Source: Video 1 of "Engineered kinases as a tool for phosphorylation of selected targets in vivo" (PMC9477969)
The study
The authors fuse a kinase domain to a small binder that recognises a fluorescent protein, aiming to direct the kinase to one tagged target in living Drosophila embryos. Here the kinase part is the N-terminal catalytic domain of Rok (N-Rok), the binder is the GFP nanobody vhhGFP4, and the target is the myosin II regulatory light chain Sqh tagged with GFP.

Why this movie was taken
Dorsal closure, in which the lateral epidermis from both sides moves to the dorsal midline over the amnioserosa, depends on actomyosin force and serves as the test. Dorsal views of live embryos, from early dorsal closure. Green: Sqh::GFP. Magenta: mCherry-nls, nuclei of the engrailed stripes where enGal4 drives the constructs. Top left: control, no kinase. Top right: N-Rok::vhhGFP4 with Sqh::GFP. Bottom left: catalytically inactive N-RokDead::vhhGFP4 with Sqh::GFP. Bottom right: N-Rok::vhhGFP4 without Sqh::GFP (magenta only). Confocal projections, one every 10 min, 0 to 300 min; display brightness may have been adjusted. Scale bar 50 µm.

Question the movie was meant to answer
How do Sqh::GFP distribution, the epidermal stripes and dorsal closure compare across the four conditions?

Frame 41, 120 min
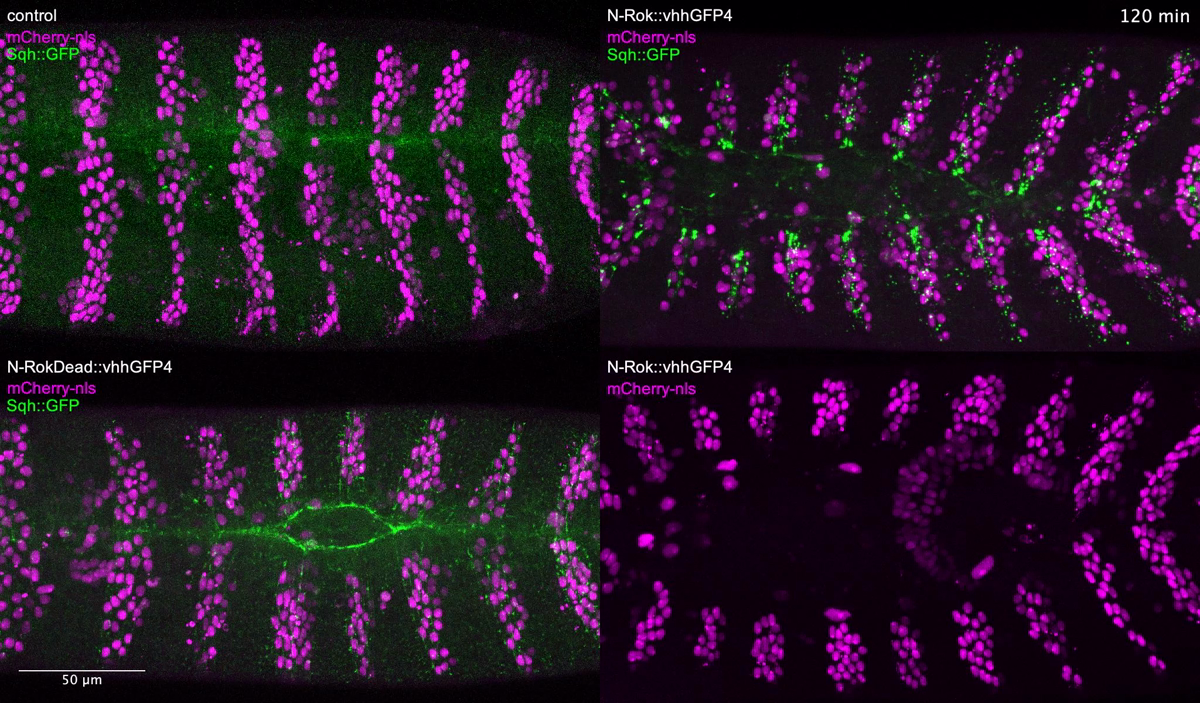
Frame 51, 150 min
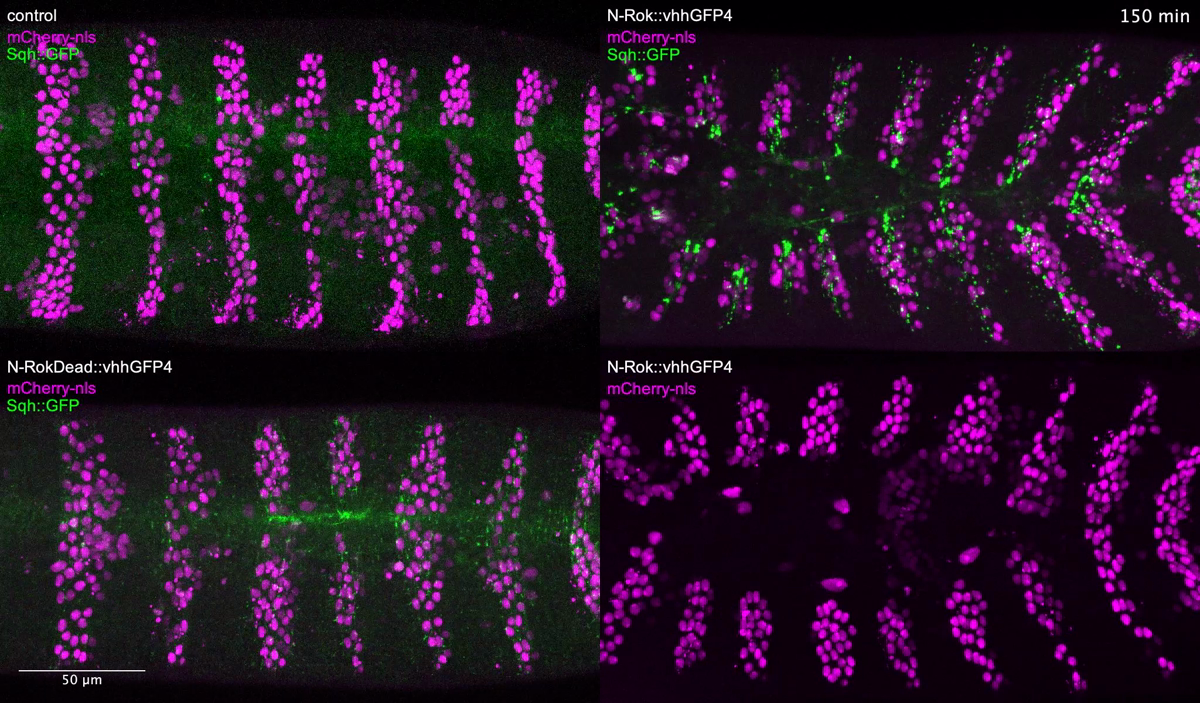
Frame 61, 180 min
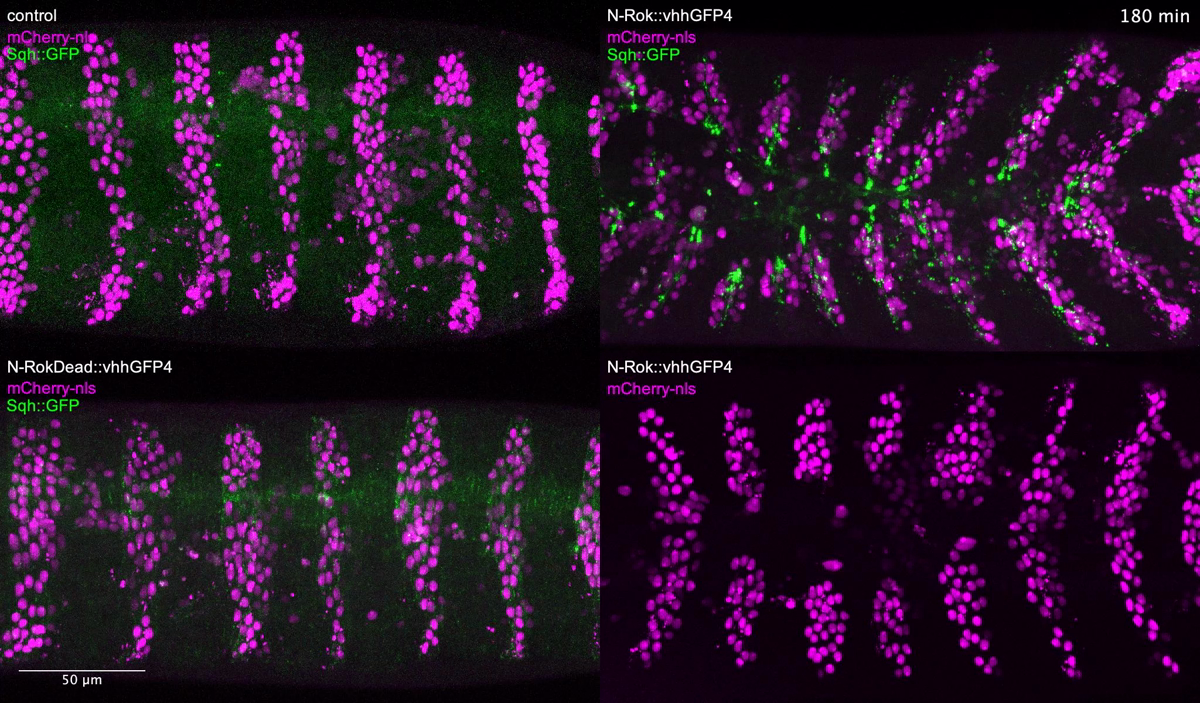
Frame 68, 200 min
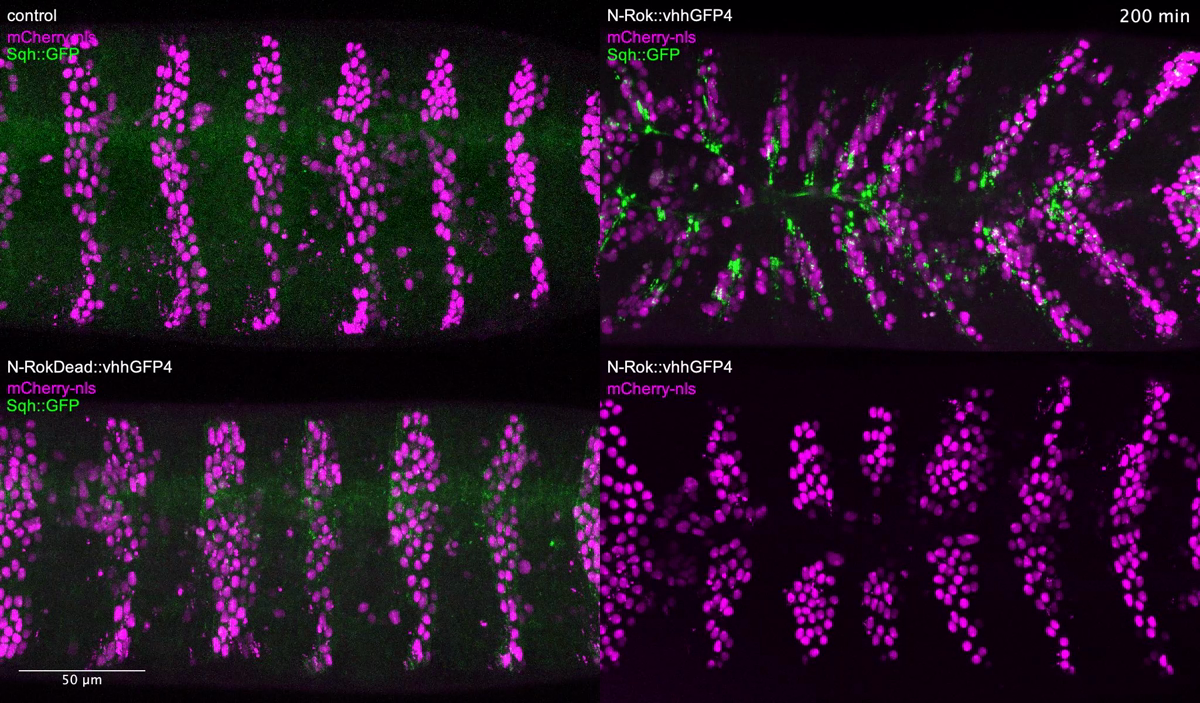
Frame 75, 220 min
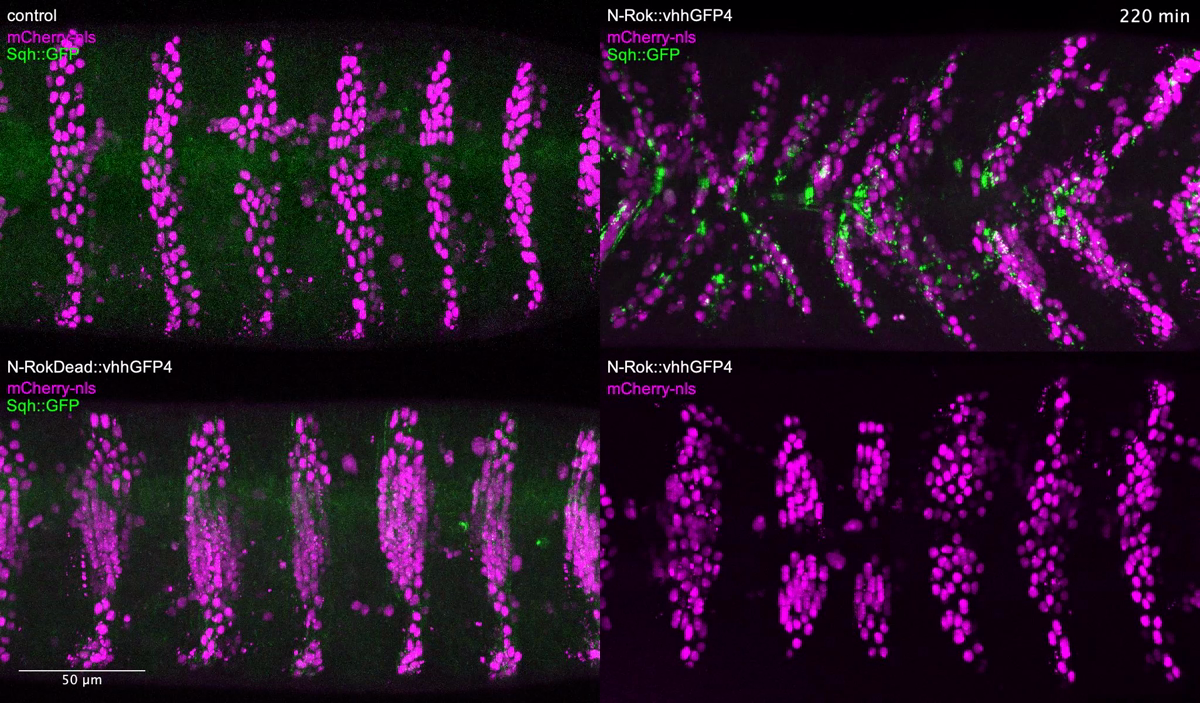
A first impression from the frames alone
The anterior gap reopens as the amnioserosa withdraws, then is drawn in without visible amnioserosa. Seen: the amnioserosa haze retreats posteriorly between 120 and 150 min, a dark gap appears, and the flanking stripe tips spread from about 35 to 46 µm before returning to about 42 µm (180 min), 30 µm (200 min) and later less. Inference: the tissue probably detaches or tears at the anterior border, the flanks recoil, and a margin purse string then takes over, as in wound closure. Lateral contraction of the kinase stripes or head involution could also spread the flanks. A switch from amnioserosa-assisted to margin-driven closure within one embryo is unusual and useful.

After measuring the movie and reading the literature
Covering tissue pulls away; gap widens, then narrows
In one fly embryo whose skin stripes have overactive myosin, the tissue covering the hole in its back withdraws from the head end, the hole's edges there move about 12 micrometres apart, and they are later drawn together although no covering tissue can be seen between them.

What is missing comes first: Video 1 has no membrane or adhesion marker, no tension measurement and only 10-min sampling, so a tear and a purse string cannot be tested. The movements can.

In the embryo with active N-Rok::vhhGFP4 and Sqh::GFP, the anterior slit hardly changes from 80 to 120 min. Between 120 and 130 min the amnioserosa haze begins to retreat posteriorly, a slit nucleus begins to slip backwards (about 18 µm by 190 min), and an anterior pair of stripe foci moves apart, from 35 to 47 µm by 160 min. A pair further back stays at 37-41 µm, so the embryo has not simply rolled or been rescaled. The observation is confirmed.

Some measurements weaken a simple picture. Only 1 of 3 tracked slit nuclei slips markedly. The upper margin moves about twice as far as the lower. An intermediate pairing also widens, from 46 to 52 µm, so the effect is graded. Motion lasts 30-40 min, too slow for one elastic snap.

Across the movies, 3 of 5 embryos with an active kinase directed to Sqh show withdrawal with an open gap (Videos 1, 4 and Vi in Video 5); dGBP1 and 2m22 do not. In Vi the anterior gap grows from 31 to 55 µm while a pair behind it narrows from 37.5 to 26 µm, repeating the event with its own control. In the glued Video 4 embryo the amnioserosa network visibly breaks up, the only direct view of tearing. Controls, inactive and untargeted embryos viewed do not show it. Progressive loss of the anterior hold under pull from the stripes is the best explanation, about 75%; cause is inferred.

The later narrowing, 38 to 18 µm from 190 to 220 min, occurs in 1 of 3 withdrawn embryos. Thin myosin lines join the foci along the arched margin and the foci later merge. A purse string is possible (about 40%), but stripe bunching or hidden amnioserosa remain as likely, and sealing is not shown. The claimed switch from amnioserosa-assisted to margin-driven closure is not established.

The paper reports aberrant closure and, in severe or glued embryos, dorsal open; Figs 3b and 4b show open embryos, and Fig. 3a skips the widening. Figs 2, S1, S2 and S3 add no gap measurement. The nearest paper, PMC10803605, already describes amnioserosa detachment, epidermal retraction and a persisting cable in adhesion mutants. What is left is a new setting, myosin-activated stripes, and one embryo whose gap then narrows: of modest interest.

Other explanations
1. Amnioserosa intact but below focus or too dim: about 10%. For: weak signal, projection, no membrane marker, only one nucleus slips. Against: that nucleus stays bright; the margin moves at the same time; Video 4 breaks up openly.
2. Stripe contraction or failed head involution spreads the flanks and the amnioserosa is merely outpaced: about 15% as sole cause. For: slow, asymmetric, graded widening; early creep of the anterior focus. Against: simultaneous onset with withdrawal; pairs further back do not widen in Video 1 or Vi. It probably supplies the pull in any case.
3. Roll, drift, zoom: under 3%; contradicted by pairs in the same panel moving differently.
4. Late phase by residual hidden amnioserosa, or by stripe bunching and fusion of foci: together about 60%. For: the foci merge while stripes crowd together; 0 of 2 other withdrawn embryos close although margin cable is visible in Vi. Against: continuous arched lines of myosin at the margin.

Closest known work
Nearest: PMC10803605 (opened): in hep and mys mutants the amnioserosa detaches from the leading edge, the epidermis retracts, and in mys the edge cable persists. Same: detachment, retraction, surviving cable. Differs: adhesion/JNK loss rather than myosin hyperactivation in stripes; no later drawing-in found in the passages read.
PMC4718732 (opened): overactive actomyosin breaks amnioserosa adhesion in a crumbs mutant, with dorsal holes. Differs: defect within the amnioserosa.
PMC9148979 (opened): induced contraction of lateral epidermis opposes closure; cites the cable as dispensable. Differs: no tear found in the passages read.
PMC4309897 (abstract only): cable tension closes non-adherent gaps in culture.
From memory, unchecked: Kiehart 2000, Hutson 2003, Rodriguez-Diaz 2008 (laser cuts, redundant forces).
Left as new: loss of the anterior amnioserosa in embryos with myosin-activated stripes, and in one of them a gap that then narrows.

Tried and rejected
Automatic dark-area threshold on Video 4 missed holes visible by eye (zero throughout 104-152) and is not used. No splice found. Roll, drift and zoom rejected by pairs moving differently. The clean claim that only one anterior pair widens was narrowed: the adjacent U2-L2 pairing also widens by 6 µm. Nucleus slip was narrowed to 1 of 3. ctMLCK in Video 4 shows broken margin segments but is too hazy to count. The first version's 'spring apart' and 'rupture' were dropped because motion lasts 30-40 min.

